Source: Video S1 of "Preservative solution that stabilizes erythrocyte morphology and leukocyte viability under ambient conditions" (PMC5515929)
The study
The authors store human blood, or neutrophils purified from it, at room temperature with or without candidate additives, then test the state of the cells. One additive is Q-VD-OPh, a broad-spectrum caspase (apoptosis) inhibitor.

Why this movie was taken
It is part of the chemotaxis test. Purified healthy-donor neutrophils were kept with 5 µM Q-VD-OPh in culture medium at 21 °C, for 96 h according to the caption (the text cites the video where it discusses 72 h). They were then loaded into a microfluidic device with a main channel containing cell capture traps and, on both sides, arrays of parallel channels (10 × 6 µm in cross-section, 350 µm long). The device was primed with the attractant fMLP (100 nM) and fibronectin, then the main channel was washed to leave a gradient. Single greyscale view, no fluorescent marker evident; 10× objective, 37 °C, 5% CO2. Recordings started just after loading and lasted 3 h; frame interval not stated; no clock or scale bar.

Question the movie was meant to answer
What do neutrophils stored with this inhibitor do when exposed to a chemoattractant gradient?

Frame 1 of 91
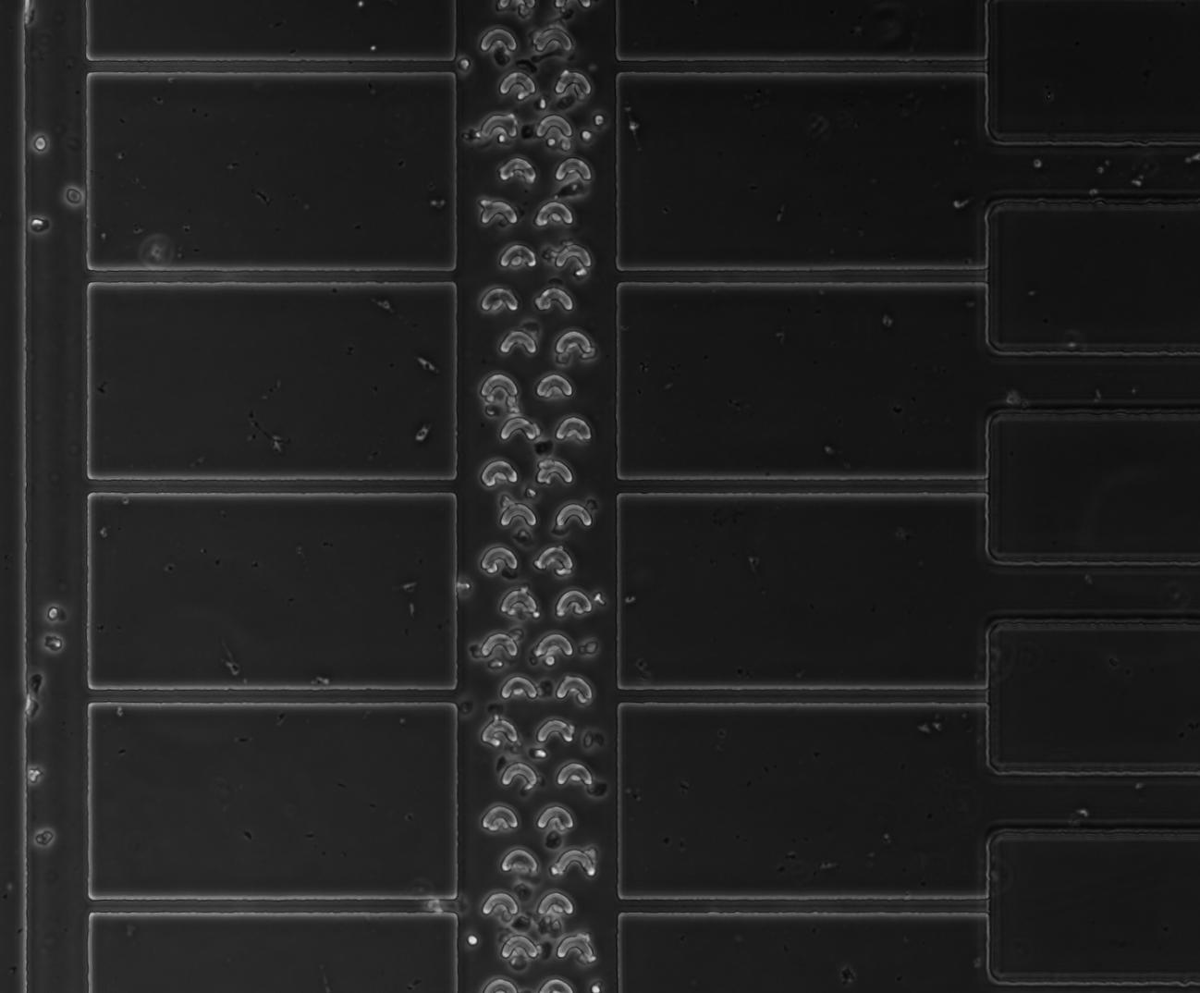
These are human neutrophils, short-lived white cells that crawl toward infection and normally die by apoptosis within about a day or two. Q-VD-OPh blocks the caspases that execute that death, but a cell kept from dying is not necessarily functional, so the experiment asks whether stored cells can still sense and migrate. From other work, fMLP, a mimic of bacterial peptides, binds the receptor FPR1. Gi signalling through PI3K and Rac then drives actin assembly at the front, while RhoA and myosin contract the rear. Fibronectin offers integrins a foothold, and the side channels, only 10 × 6 µm, require a cell to deform as it crawls toward the fMLP remaining inside them.

The cells are still near their starting line: most sit in or between the crescent-shaped traps of the main channel, and the narrow side channels are empty except for one cell about 20 µm inside the lowest left-hand mouth, which may be the first migrant or may have been pushed there by loading. Some cells are compact and bright, while others are darker and irregular, probably already adhering and flattening on fibronectin, although a still image cannot establish viability. A few lie by the channel mouths, and a handful of rounded cells occupy the outer channel beyond the left-hand array; with recording just begun, these were probably placed there by loading flow rather than by migration.

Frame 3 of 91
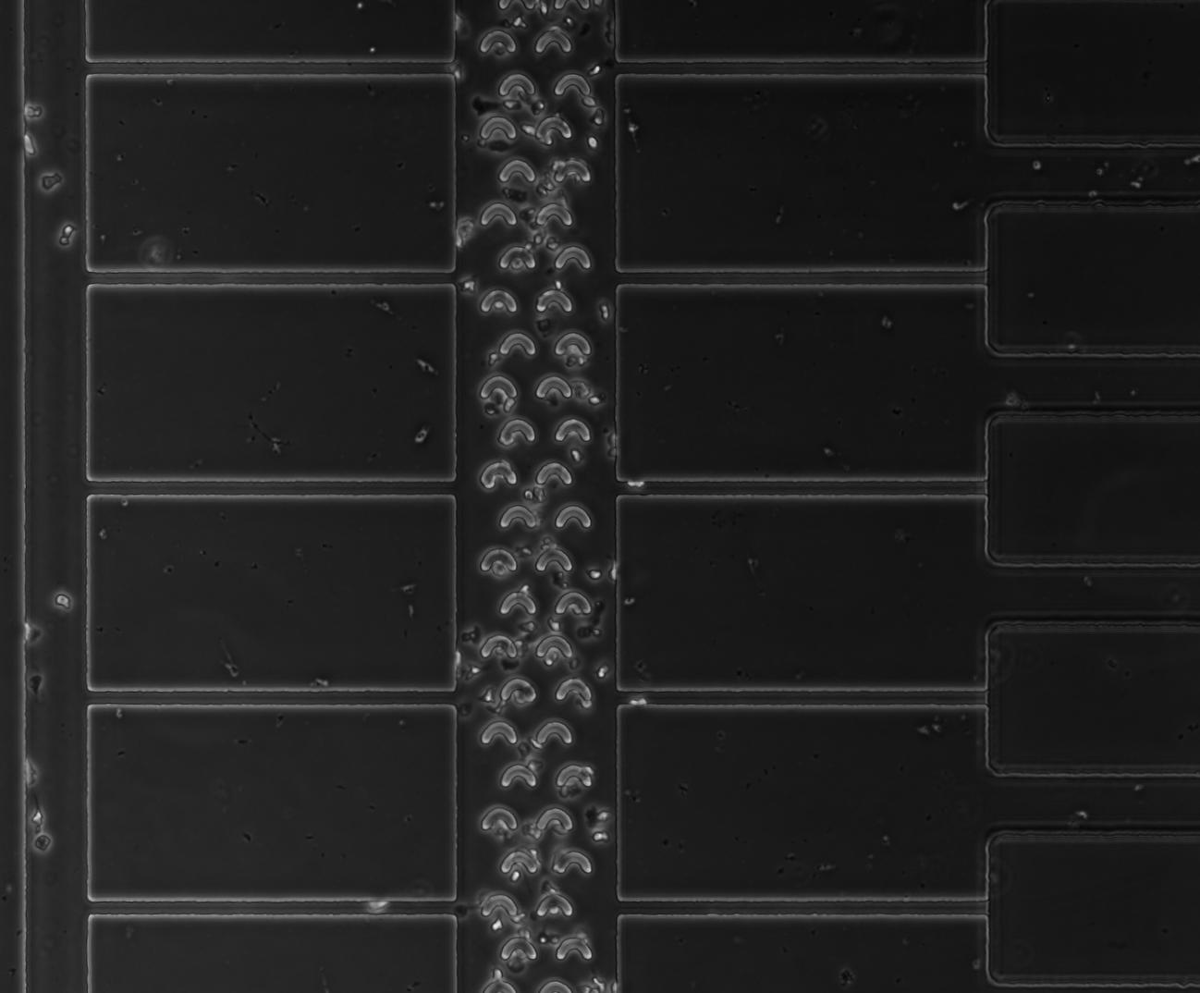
The stored neutrophils are already polarizing and crawling out of the traps toward both walls, so caspase-inhibited storage has left at least some of them with working motility. Irregular or elongated cells gather along both channel walls, and two have just entered separate right-hand channels, the third and fourth. In the lowest left-hand channel the early occupant keeps moving deeper, about 50 µm over two intervals; if the 91 frames span the 3 h evenly, that is roughly 13 µm/min, a normal neutrophil crawling speed.

Spread toward opposite sides is hard to explain by one residual flow and fits Rac-driven fronts biased by FPR1 signalling, though random motility is not yet excluded. Cells in the outer channel also change shape and position, so they too are probably active, whatever brought them there.

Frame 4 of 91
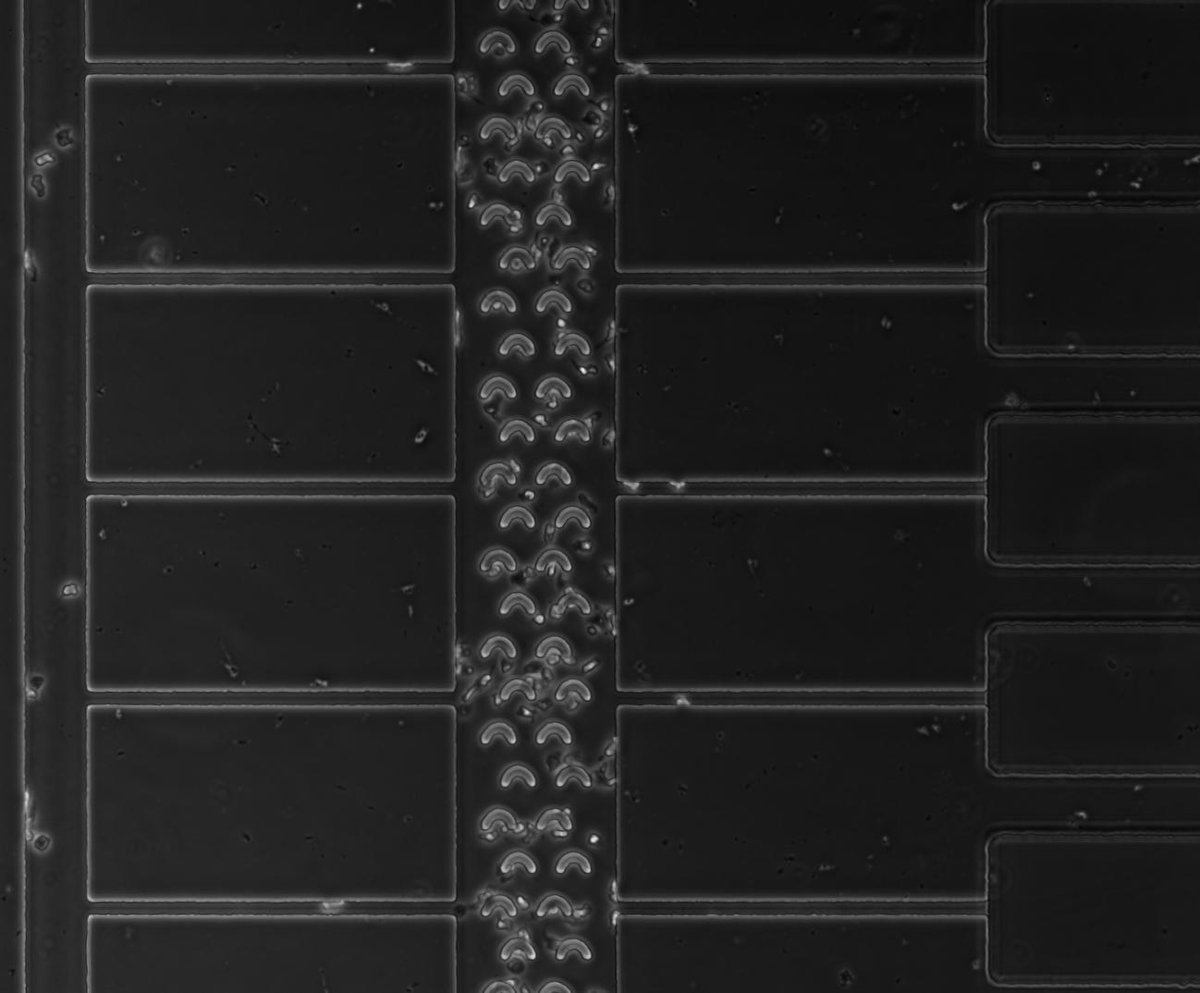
The stored neutrophils are now migrating persistently outward, and more are joining them: the side channels held three cells and now hold six, spread over both arrays. All three earlier occupants kept advancing, each about 40 µm in this interval. With even frame spacing that is roughly 20 µm/min, brisk for a neutrophil and faster than the two-interval average I gave for the leader in the left-hand array. Similar progress toward opposite sides argues further against residual flow.

Squeezing through while holding speed suggests that actin still drives the front and myosin still retracts the rear. Two cells now travel in single file in one right-hand channel; the follower is probably reading the same fMLP gradient, though a relay signal such as LTB4 from the leader is possible.

Confinement alone favours straight runs, so persistence is not yet proof of gradient sensing. In the main channel, many cells remain among the traps, reshaping and repositioning, while others press against both walls.

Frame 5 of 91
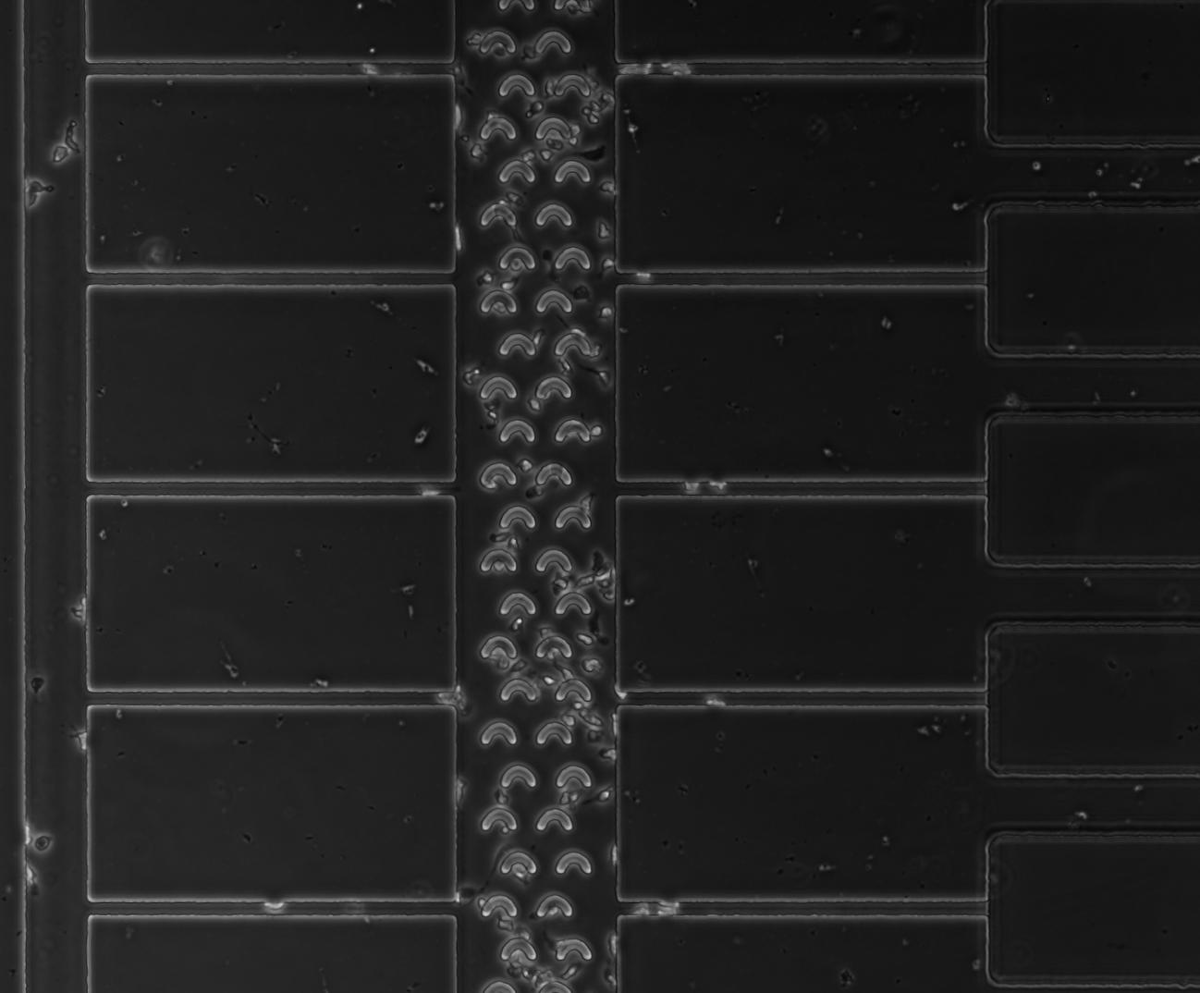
The stored neutrophils are now entering the side channels in numbers: occupancy has roughly doubled, from six to about a dozen, and nine of the ten visible channels hold at least one cell. This near-synchronous recruitment toward both sides suggests that a sizeable part of the population, not a few exceptional survivors, can still polarize and deform.

All cells already inside moved farther outward, with no reversal. With even frame spacing, their speeds range from about 14 µm/min to nearly 30 µm/min for the leading left-hand cell, so motor output varies between cells. In the two-cell right-hand channel, the follower narrowed the gap from about 45 to 25 µm. The leader is probably slowing it less by depleting fMLP than it could help by releasing LTB4, but a faster follower alone explains this.

At another left-hand mouth, a cell spreads around the corner as it enters. It probably probes with actin-rich protrusions before myosin contraction brings its body in. Consistent outward movement supports chemotaxis, although confinement still favours persistence.

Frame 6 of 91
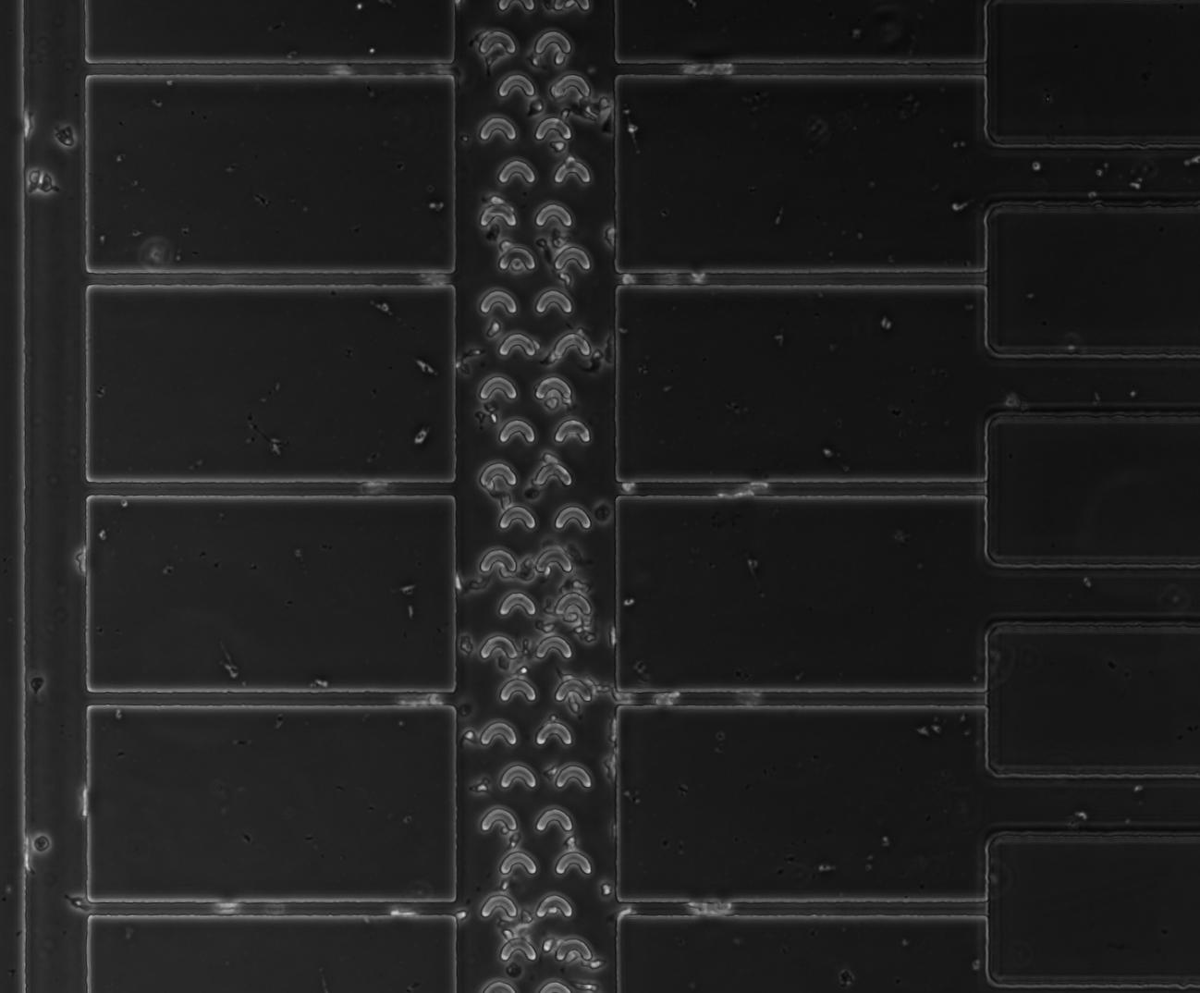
The stored neutrophils keep up their recruitment: occupancy rises from roughly 14 cells to about 22, and the last empty channel now holds one. Every earlier occupant that can be followed has moved farther outward, at about 13 to 28 µm/min with even frame spacing. Polarity and contractility are therefore being sustained, not spent in an initial burst.

Files now form on both sides, with three cells in several channels, and the right-hand pair noted earlier lies almost end to end. Shared FPR1 sensing of fMLP is enough to explain the files; an LTB4 relay remains a guess. Now that the follower has caught up, the leader may limit its speed, unless these deformable cells can squeeze past one another.

In the main channel, elongated cells stretch from a trap into a lower right-hand mouth, consistent with attractant leaking from it. Others cluster around a trap slightly higher, where a group had been nearer the wall, so movement in the open space is less uniformly outward. Crowding, weak local gradients or neutrophil-released signals could each explain that cluster.

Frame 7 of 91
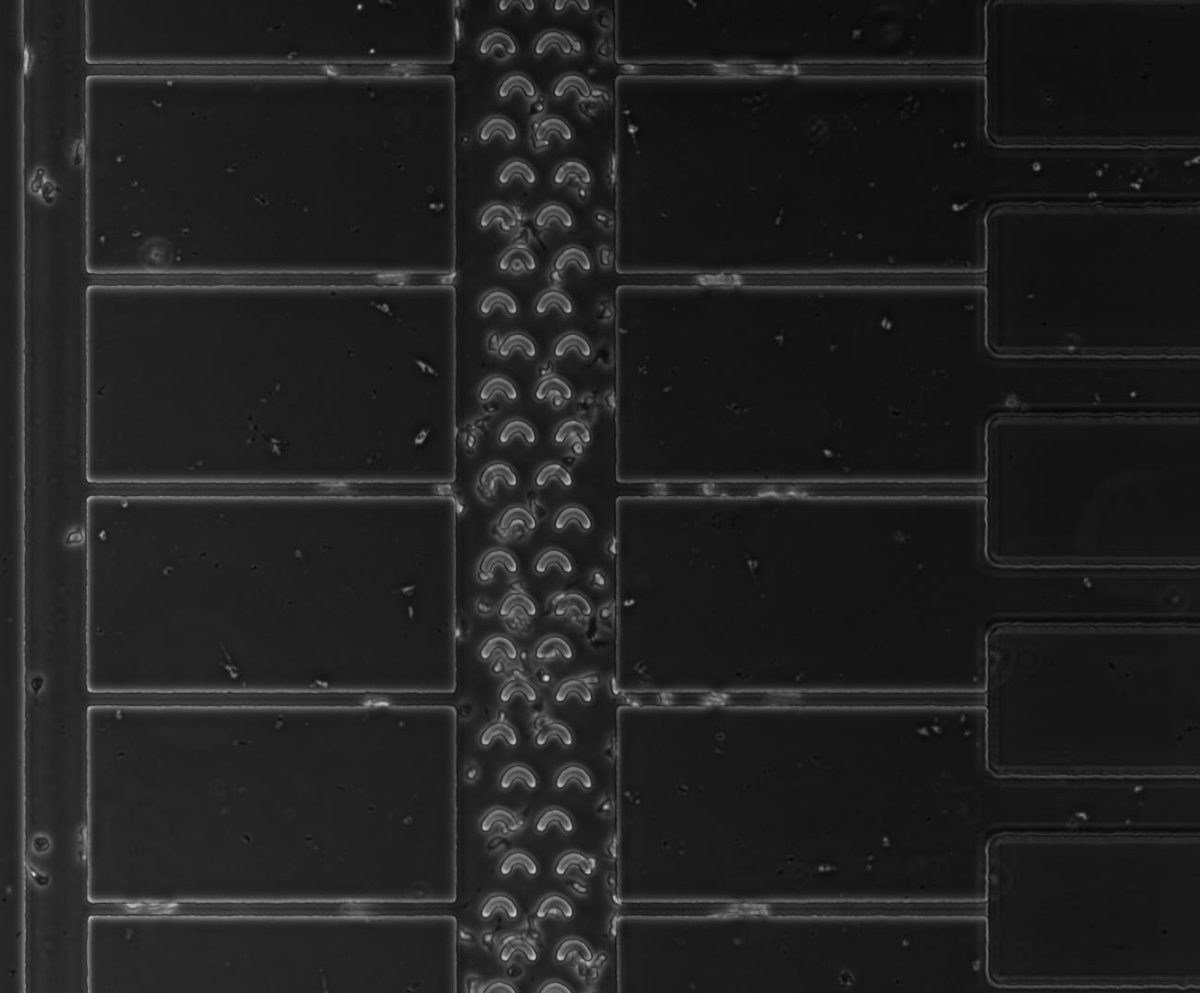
The stored neutrophils are still feeding into the channels, and the cells inside now separate clearly by speed. Occupancy edges up from about 22 to roughly 25. With even frame spacing, the leading pair in the lowest left-hand channel advances at least 85 µm, over 40 µm/min, and approaches the outer end. The front cell of the lower right-hand file advances only about 15 µm/min, while the next closes on it. Speeds this unequal probably reflect cell-to-cell differences in actin and myosin output or in how tightly each cell fills its passage.

That same file grows from three cells to four as one enters at the mouth where elongated cells were reaching earlier, which supports the idea that they were being drawn in. In one upper right-hand channel, a cell at the mouth is no longer distinct; it may have caught up with those ahead or backed out.

The trap cluster has thinned, with cells now near the wall and around a neighbouring trap, so it looks like transient crowding rather than a stable swarm.

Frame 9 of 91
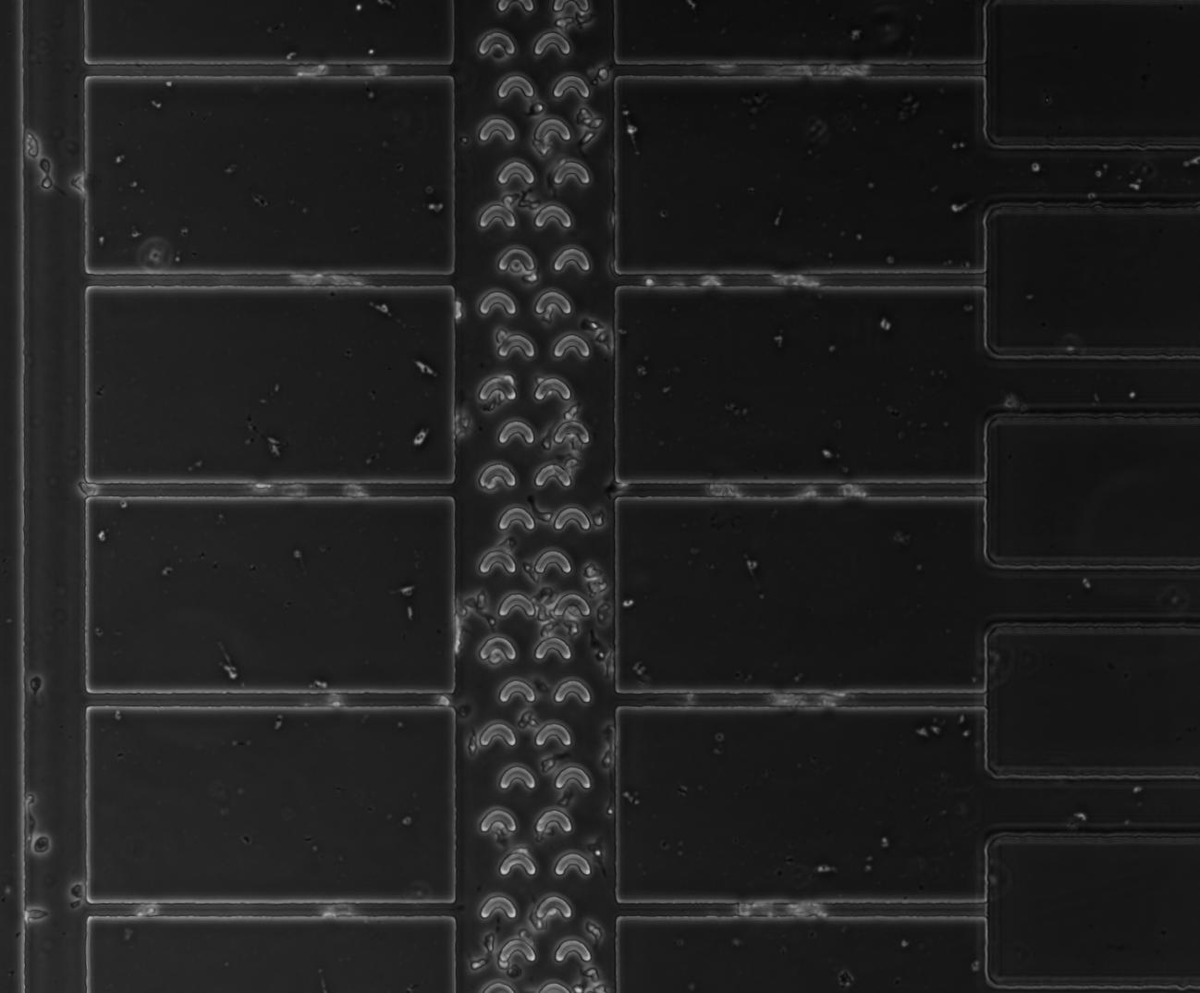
The fastest stored neutrophils are now finishing the whole course. In the lowest full left-hand channel, one reaches the outer end and then disappears from it as a new elongated cell turns up in the outer channel beyond, so it has probably completed all 350 µm. A close companion and the cell behind it barely advance, so fMLP exposure does not keep every cell moving equally fast.

On the right, files gather behind slow leaders. In the lower file, the front cell manages only about 11 to 13 µm/min while its followers close into one train. In the channel below, a newcomer runs at roughly 35 µm/min until it meets the cells ahead. Slow cells may obstruct faster ones, although each cell's own drive could also set its pace.

Counter to the outward traffic, an outer-channel cell crawls along the wall and noses into a left-hand outlet, so local exploration also occurs. In the main channel, cells gather at one trap and then around a neighbouring one, so the clusters still look transient.

